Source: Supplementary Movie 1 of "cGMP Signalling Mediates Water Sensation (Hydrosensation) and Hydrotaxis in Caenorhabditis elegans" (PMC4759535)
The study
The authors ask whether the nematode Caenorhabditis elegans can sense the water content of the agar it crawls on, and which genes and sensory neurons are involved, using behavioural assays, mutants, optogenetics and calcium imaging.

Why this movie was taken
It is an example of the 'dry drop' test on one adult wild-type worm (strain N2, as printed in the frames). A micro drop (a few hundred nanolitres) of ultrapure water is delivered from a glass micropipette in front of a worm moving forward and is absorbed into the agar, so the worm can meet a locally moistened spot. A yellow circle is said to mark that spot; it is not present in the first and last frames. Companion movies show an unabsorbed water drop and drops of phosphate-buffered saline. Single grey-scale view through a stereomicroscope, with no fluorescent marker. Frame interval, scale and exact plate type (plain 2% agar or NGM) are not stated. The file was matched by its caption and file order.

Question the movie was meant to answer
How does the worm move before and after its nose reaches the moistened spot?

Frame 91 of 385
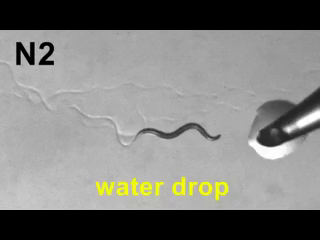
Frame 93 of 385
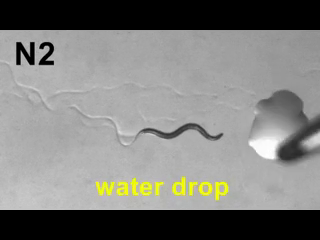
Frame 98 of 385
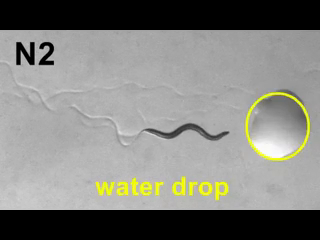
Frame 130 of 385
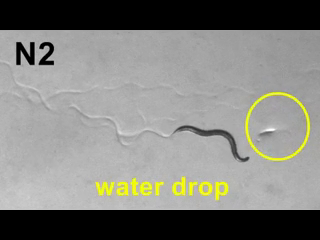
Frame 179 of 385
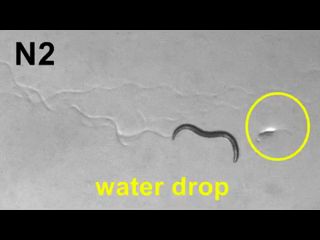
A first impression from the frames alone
Advance and head alternation both seem to stop with only the nose tip inside the former wet footprint. Seen: the nose reaches the edge near frame 142 and is barely deeper at 153, while the tail, moving at near-baseline pace from 131 to 142, almost stops. Comparing frames 93 and 98 with 142 and 153, the nose lies about where the free pool's edge had been, so the circle is a fair boundary on this side. The rest of the head and neck lies outside it. The head also keeps the same bend direction from about 130 to 164, although baseline switches came about every 20-25 frames. Inference: wet contact at the nose tip may be enough, and the worm may hold its head phase before the command state flips to backward, a decision pause and not an immediate reflex. Established: reversals suppress head oscillation, but here the hold seems to begin before visible backing.

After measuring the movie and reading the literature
Worm slows at wet spot, then backs up
In one movie of one worm, forward crawling slowed almost to nothing and turned into backing within about half a body wave's worth of frames after the nose tip entered a moistened patch, and the head kept bending during that time instead of freezing as first thought.

What cannot be tested comes first: this is one worm and one contact, with no second dry-water movie, no spontaneous forward-to-backward turn for comparison and no neural recording. Cause and mechanism are inferred.

The first reader proposed that advance and head swinging both stop with only the nose tip on moistened agar, a 'decision pause' before backing.

The slowing is real in this worm. Its body wave travelled at about 1.1 px/frame until frame 141, just after the nose crossed the ring, reached zero near 148.5 and ran backward from 150. Pace before contact never fell below 0.62. The nose went about 4 px past the ring, some 5% of body length, where the free pool had been. Speed stayed within 0.5 px/frame for 12 frames, against 3 to 3.5 at three other turns in the movie, but within 0.3 only for 2.8 and 2.0 frames, little more than elsewhere. 'Creeping' is fairer than 'stopped'. One worm crossing absorbed saline kept its pace and head swings.

The frozen head is not confirmed. From 130 the nose tip unbent steadily, reached +16 degrees at 148 and bent back. Only the neck kept its bend, 127 to 175. A travelling bend that stops and is retraced does this without any hold: the curvature map mirrors itself about frame 150 (r = 0.96 over 18 frames, 95th percentile elsewhere 0.30), which predicts neck loss near 172. Against this, over 12 frames a still posture fits nearly as well (0.91 against 0.98), the mirror is weaker in the neck (0.74-0.88), and two other turns mirror poorly. An active hold is therefore unlikely, not excluded.

Brief pauses between forward and backward movement, longer than in the opposite turn, are already described (PMC4798983). The source paper reports backing on nose contact; its drop-test plots give percent responding only and Figure 1j samples every 2 s. Head-swing suppression by tyramine is known during reversals (PMC8932558); nothing here shows it starting earlier.

That water caused the reversal rests on timing, one saline worm and the paper's group data. The worm also changed direction three more times and slowed twice later without new contact, so chance is possible. A small sampling movement of the nose, as suggested at acid borders (PMC4653917), rests on one 1-2 px deflection beside an overlay. About half the frames are duplicates, so timing is good to about two frames.

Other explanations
1. Decision pause with an actively held head phase (the reader's inference). FOR: |speed| <= 0.5 for 12 frames, longer than 3 other turns; neck sign kept 48 frames; weaker neck mirror; static posture fits 12 frames at 0.91. AGAINST: tip kept unbending and switched sign; neck duration near the mirror prediction; backing from about 150; no long stop at 0.3 px/frame. Likelihood 0.12. A plain brief pause without a hold is part of the best explanation.
2. Tyramine-type suppression of head oscillation starting before backing. FOR: known in touch-evoked reversals (PMC8932558). AGAINST: tip moves during the slow phase. Untested by drug or mutant. Likelihood 0.05.
3. Physical stop by surface tension or softened agar. FOR: slowing within frames of the edge. AGAINST: 1 dry PBS worm crossed without it; active backing follows. Likelihood 0.05.
4. Spontaneous reversal that happened at the edge. FOR: the same worm changes direction three more times (near 183, 190, 249) and slows below 0.5 twice in later forward runs (269-273, 290-292). AGAINST: timing to contact; none before contact. Likelihood 0.15-0.2; not excluded by one contact.
5. Duplicated or dropped frames. FOR: about half the frames are duplicates, true intervals unknown. AGAINST: slow phase spans at least six distinct images. Likelihood 0.03.
Rivals 4 and 5 are not exclusive with the kinematic description, so the numbers do not sum to one.

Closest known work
NEAREST: PMC4798983 (passages opened). Defines forward, reverse and pause states from high-resolution velocity; distinct pauses at forward-to-reverse transitions, on average longer than at reverse-to-forward, plotted for pauses of 2-9 video frames. Same: brief slow phase at forward-to-reverse, here longer than at the opposite turn. Differs: free search, not water. LEFT AS NEW: only that one such transition is seen at a water spot with about 5% of the body inside, and one brief tip deflection; neither is more than a single instance.
PMC4653917 (passages opened): reversal at an acid border, with small head swings distinct from undulation, read as possible sampling. Differs: acid.
PMC3703451 (passages opened): noxious heat; head stimuli give reversal, midbody stimuli sometimes a pause read as time to gather evidence. Differs: heat, pause at midbody.
PMC8932558 (passages opened): tyramine and LGC-55 suppress head oscillation during touch-evoked reversal. Differs: here the tip moves before backing.
PMC4562599 (abstract opening only): LGC-55 in head relaxation during escape.
PMC4759535: the source paper.

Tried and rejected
First segmentation returned nothing. Second lost the nose behind the ring; red-channel tracking replaced it. Tail-match speed is noisy where the tail merges with the track; curvature phase used. First Movie 3 track was cut short inside its ring and redone. Movie 2 could not be tracked. A splice at 166-170 was not needed. The 12-frame mirror value (0.98) was dropped as main evidence because a still posture gives 0.91. No conversion to seconds: frame interval unstated.

